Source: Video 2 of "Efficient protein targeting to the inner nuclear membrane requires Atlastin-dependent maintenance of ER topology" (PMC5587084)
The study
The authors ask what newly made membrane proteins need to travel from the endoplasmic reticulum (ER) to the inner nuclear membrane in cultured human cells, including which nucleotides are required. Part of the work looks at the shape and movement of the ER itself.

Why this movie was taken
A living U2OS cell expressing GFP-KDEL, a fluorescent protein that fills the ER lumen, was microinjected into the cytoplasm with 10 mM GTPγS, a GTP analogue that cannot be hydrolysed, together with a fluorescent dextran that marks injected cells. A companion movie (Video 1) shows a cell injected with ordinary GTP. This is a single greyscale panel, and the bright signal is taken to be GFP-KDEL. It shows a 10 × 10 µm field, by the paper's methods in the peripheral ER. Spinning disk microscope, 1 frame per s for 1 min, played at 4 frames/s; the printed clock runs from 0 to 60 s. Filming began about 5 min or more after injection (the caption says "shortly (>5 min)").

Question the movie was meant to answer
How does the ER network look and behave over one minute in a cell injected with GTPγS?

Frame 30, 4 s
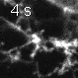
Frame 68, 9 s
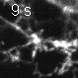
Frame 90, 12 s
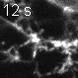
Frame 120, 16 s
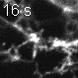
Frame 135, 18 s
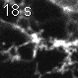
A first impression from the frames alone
A swinging tip becomes confined where three strands meet, a possible capture despite GTPγS. Seen: at 3–7 s the tip swings by more than half a micrometre, and at 5 s it lies clearly to one side of the tubule below. From about 25–29 s it stays nearly in place, and by 47–56 s the arching tubule runs smoothly into it with the lower tubule ending at the same point. Inference: a loosely held end may have been caught, by tethering or residual fusion, which would be a gain of a local junction. The notes call it a probable junction but do not connect it with the loss of swinging. A faint link may have existed throughout, and the agitation may just have stopped.

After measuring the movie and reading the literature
ER tip wobble near an existing junction
In one cell given a non-hydrolysable GTP analogue, a thick ER process makes one brief swing and quiets well before neighbouring strands draw close to it, so loss of swinging is not a sign of capture, although a faint contact seen at the very start does fade and then come back.

Not testable here: whether the strands are one continuous membrane (no z-stack or bleaching), and whether this repeats (one tip, one cell, one GTPγS movie).

The first reader proposed that a loosely held ER end, swinging at 3-7 s, was caught around 25-29 s although GTP hydrolysis was blocked. Two parts need separating: did the tip become confined, and did it gain a contact?

The swing is real, one event of 576 nm over 0-7 s in 61 true images. Confinement beginning at 25 s is not. The tip is quiet from about 7-8 s: sideways SD 48 nm at 8-24 s, 61 nm at 25-48 s, and 84 nm at 49-60 s when it stirs again. Relative to two of three landmarks, 8-24 s and 25-48 s are equal; relative to the hub, the later period is steadier (69 vs 109 nm), which counts against me.

Contact is less clear than I first reported. Direct tip-to-lower-tubule light above predicted blur appears in 2 of 4 images at 0-3 s, strongly at 0 s, then in 1 of 21 at 4-24 s and 27 of 36 from 25 s. So the strands met before the swing, the direct link was then mostly undetected, and it returned. The return fits reattachment, but also fits the tip drifting about 2 px back towards the tubule within the blur. In any case the tip was quiet for about 17 s without detected direct contact, and moved again at the end with it. Contact and quiet are therefore not tied together. By eye, the arching tubule still turns up to the tip at 5 s, which might mean it held on throughout; my blur test could not show this.

Meanwhile the arching tubule approaches, from about 0.6 to 0.3 µm, mostly at 17-25 s, about 21 nm/s. Part reflects a rising ring. The rate is of the same order as junction mobility in untreated COS7 cells. Sliding or neck shortening is inference.

The source paper already plots just under one successful and one unsuccessful attachment per 100 µm² per minute under GTPγS, so even a true capture here would fall within its count. Oscillating tubules and sliding junctions are described. In vitro, GTPγS did not support tethering by a yeast homologue, a different setting. The four companion movies give no like-for-like test.

Verdict: a real swing, no confinement at 25 s, and a renewed close contact whose nature cannot be told. Low interest.

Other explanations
1. True new or regained attachment at about 22-28 s by tethering or residual fusion, about 22%. For: 27 of 36 vs 1 of 21 images with direct contact; arching tubule closes in at the same time; the paper plots just under 1 successful attachment per 100 µm² per min with GTPγS. Against: tip quiet since 7-8 s; contact already present at 0 s; movement returns late; GTPγS did not support tethering by yeast Sey1p, a different protein and setting.
2. Overlap in projection or focus change, about 15%. For: single plane, gap of only a few pixels. Against: the arching tubule bends up to meet the bead late.
3. Frame duplication or drift artefact, about 3%: swing persists in unique frames and relative to three landmarks (131-187 nm SD at 0-7 s).

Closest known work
Nearest: PMC5587084 (source, opened), which counts residual and failed attachments under the same treatment. Left as new: only the time course of one tip, which is not a new kind of event.
PMC8355327 (opened, passages): established ER tubules and junctions oscillate; same type of motion, Vero cells, no GTPγS.
PMC11494354 (opened, passages): tension-driven junction sliding, mobility about 0.03 µm/s in COS7; approach here 0.021 µm/s, same order only.
PMC5021524 (opened, passages): GTPγS disassembles a Xenopus ER network; maintenance is less sensitive than formation; tubules slide along one another.
PMC5562884 (opened, passages): GTPγS did not support Sey1p tethering of liposomes.
PMC6628656 (opened, passages): ATL1 R77A makes junctions likely by tethering without fusion.

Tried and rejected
My first claim that the tip was joined throughout: narrowed, since the stricter straight-line test found direct contact in only 1 of 21 images at 4-24 s. Correlation of tip x with arching-tubule height: no significant link within any period; the whole-movie value follows the shared slow trend. Tip-to-arching blur test: uninformative, at or below prediction even late when they visibly meet. Bottleneck brightness as proof of continuity: not accepted, null too distant. Upper-right spike as free-end control: jumpy centroid. One of four Video 4 tracks lost its target. Five searches of titles and abstracts found no report of this exact event.

